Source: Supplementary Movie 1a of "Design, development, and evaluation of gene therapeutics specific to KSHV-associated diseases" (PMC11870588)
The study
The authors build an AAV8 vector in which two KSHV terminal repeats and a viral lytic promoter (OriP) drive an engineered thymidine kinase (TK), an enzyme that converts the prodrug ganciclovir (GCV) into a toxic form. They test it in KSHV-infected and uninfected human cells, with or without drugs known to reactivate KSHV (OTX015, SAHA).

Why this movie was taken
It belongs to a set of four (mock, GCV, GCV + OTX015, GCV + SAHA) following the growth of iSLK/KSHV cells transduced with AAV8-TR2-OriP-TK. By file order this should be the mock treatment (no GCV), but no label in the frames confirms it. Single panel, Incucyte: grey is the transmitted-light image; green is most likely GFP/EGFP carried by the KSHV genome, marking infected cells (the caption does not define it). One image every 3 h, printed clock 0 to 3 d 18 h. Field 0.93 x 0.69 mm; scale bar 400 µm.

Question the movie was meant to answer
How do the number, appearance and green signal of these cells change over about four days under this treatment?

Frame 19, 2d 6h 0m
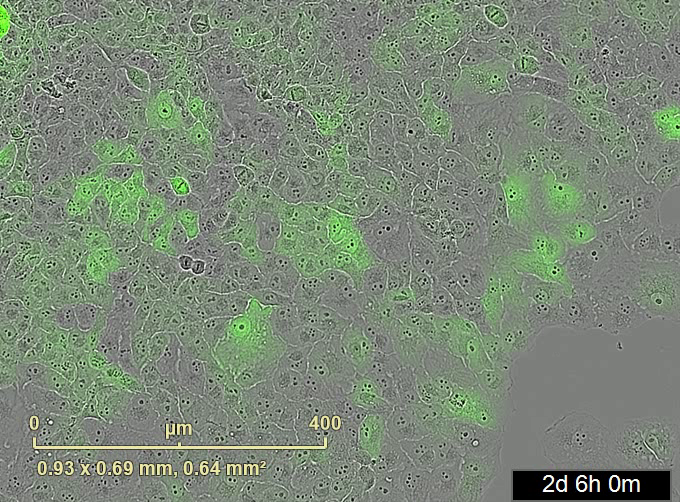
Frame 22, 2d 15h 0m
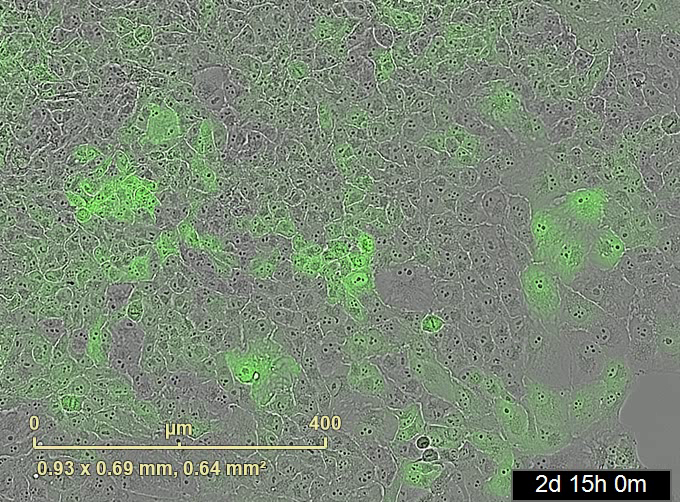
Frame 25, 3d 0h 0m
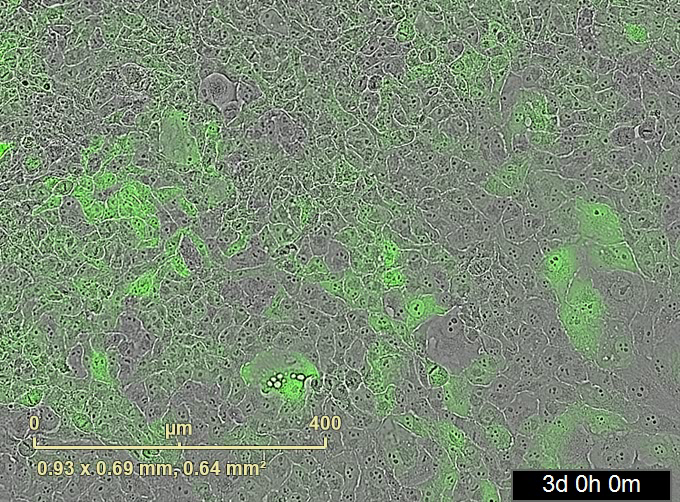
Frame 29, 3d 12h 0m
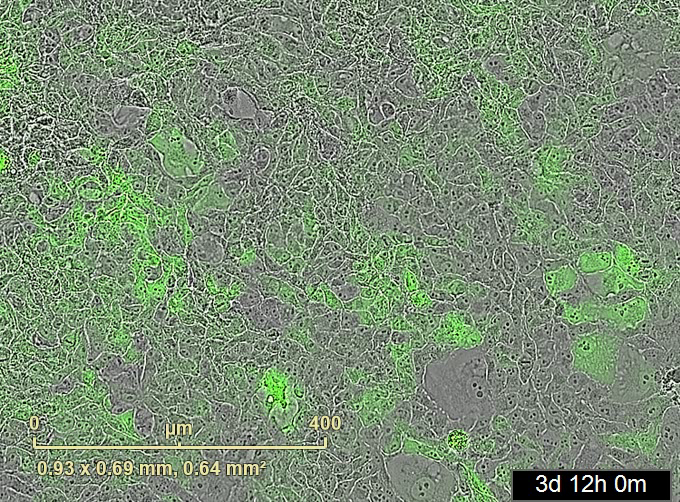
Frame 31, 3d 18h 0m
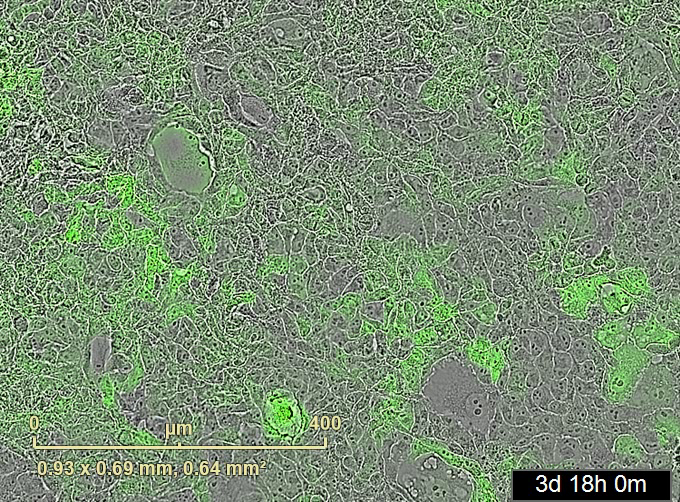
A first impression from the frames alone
A large cell rounds, respreads undivided with two sets of nucleoli, then balloons into a smooth oval after confluence. Frames: the cell is flat with one large nucleus at 2d 6h, round and bright at 2d 9h, and one broad smooth cell at 2d 12h. Nucleoli then sit in separate groups. At 3d 0h to 3d 12h its outline is irregular and folded. By 3d 15h it is a sharply bounded, featureless oval with nucleoli at the rim, and it is larger still at 3d 18h. Inference: failed cytokinesis gave a binucleate, probably tetraploid cell, which later formed a huge vacuole or swelled osmotically. About a day and a quarter separates the two events, so the later swelling may be a delayed consequence of tetraploidy, or it may be unrelated and driven by confluence. No metaphase plate was seen, and the oval could be a fluid-filled dome involving more than one cell.

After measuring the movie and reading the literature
Undivided two-nucleus cell stretches into smooth oval
In a crowded, apparently untreated culture of virus-carrying cells, one bright cell rounded up as if to divide, flattened again as one cell with two groups of nucleoli, and 30 hours later was a smooth, sharp-edged oval about two and a half times larger; two other smooth cells in the same field showed only one nucleus each.

No stain, z-stack or fast sampling exists for this movie, so cause and mechanism are untested. What follows is one cell in one movie.

The event is real. A flat green cell with one nucleus and one prominent nucleolus (2d 3h-2d 6h) is a bright sphere at 2d 9h and, at 2d 12h, one broad cell with two groups of nucleoli. Both groups persist in 11 frames with no border between them. Failed cytokinesis is the best inference, about 80%. Against it, no metaphase plate was caught, although three other rounded cells in the same movie show one.

The cell then enlarges from 1878 to 4663 µm2 by hand outline, loses texture, and halves in mean green while summed green is kept. An automatic measure agrees on the ends but not on a smooth rise: smooth area grows to 691 µm2 by 3d 0h, falls back, is nearly zero at 3d 12h when the cell is folded, and jumps to 1765 and 2717 µm2 in the last two time points. So the taut oval does form abruptly, as the first reader said, but smoothing began within 6-12 h of respreading.

Is doubled DNA the cause? Of three clearly smooth cells with visible nuclei at the end, only the target has two nucleolar groups. A GFP-negative giant with one nucleus covers about 3000 µm2, and a smaller bright-rimmed cell with one nucleus appears in the last interval. Two nuclei are therefore not required for a smooth cell, though neither comparator matches the target in both size and rim, and their ploidy is unknown. Crowding, stretching a thin cell or lifting it over fluid, is simpler; kidney epithelial sheets form domes of stretched cells at confluence. A giant vacuole remains possible. The three drug movies stay sparse and cannot test this.

The source paper describes no such cell in the passages and figures opened. Its mock iSLK/KSHV still in Fig 3e does contain three smooth, bright-rimmed patches, one about 100 µm across and GFP-dark, but these may be gaps. If they are cells or domes, smooth ovals are common in this dense culture, which would further weaken any tie to failed division.

Mononucleate mothers giving binucleate cells, domes and giant vacuoles are each known. What remains new is their order in one cell.

Verdict: observation confirmed; failed division probable; the causal link to swelling unsupported. Deciding test: z-stacks with nuclear, membrane and fluid-phase dyes, scoring smooth cells by nuclear number.

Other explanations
1. Giant intracellular vacuole (about 0.25). For: green is lowest away from the nuclei (9-16 against 37-49 at fr 31); clear GFP-poor patches at fr 27-29. Against: summed green not lost, fine granules across the interior, no inner wall like the refractile vacuoles in another cell and in media-5. Not excluded.
2. Osmotic or dying-cell swelling (about 0.1). For: abrupt taut outline at fr 30. Against: nucleoli sharp and green retained. Later fate unseen.
3. Unseen border between two daughters, or fusion (about 0.15). For: no membrane marker, plate not seen. Against: no line in 11 frames, single continuous outline.
4. Delayed effect of tetraploidy (about 0.12). For: order of events in one cell, and it is the largest taut oval. Against: 2 of 3 smooth cells show one nucleus.
5. Ganciclovir toxicity (below 0.05): mock by file order, grows to confluence. KSHV, vector or selection effects are untested.
6. Focus or display artefact (below 0.03): neighbours sharp, field texture rising.

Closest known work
Nearest, opened: PMC11090133, hepatocyte organoids, where 5-8% of M phases take a mononucleate mother to one binucleate cell by furrow regression. Same: first half. Differs: cell type, markers, no ballooning.
PMC10690596, opened: confluent MDCK sheets form fluid domes with stretched cells. Same: kidney epithelium, confluence, larger cell area. Differs: multicellular, no division failure.
PMC11542918, opened: giant unilocular vacuole in detached mammary cells after actin disruption. Differs: suspended, drug-treated.
PMC12152104, opened: iSLK protocol advising against growth past confluence; passages read mention no giant or balloon cells.
Abstracts only: PMC9944300, PMC11360263, PMC3291660, PMC4006916, PMC4844753.
Left as new: one cell in which apparent failed division is followed by single-cell ballooning at confluence.

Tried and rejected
My earlier reading that swelling was simply gradual: the automatic measure shows early smoothing, reversals and an abrupt end, so it was narrowed. Drift by phase correlation: uninformative after crowding. Whole-field smooth-region census: fails in fr 10-20 (nan) and picks up bare substrate in fr 22-26. Relative thresholds leak. Tracing the grey giant before fr 19-20: not secure. Grey cell at (210,80): overlies or contains a round body and later shrinks, not counted. Green giant at (280,390): contracts with refractile vacuoles, a different fate. Smooth patches at (400,220) and (643,394), fr 31: edges and nuclei unclear, not counted. Literature searches on tetraploidy with vacuolation, iSLK vacuoles and single-cell domes: no match.

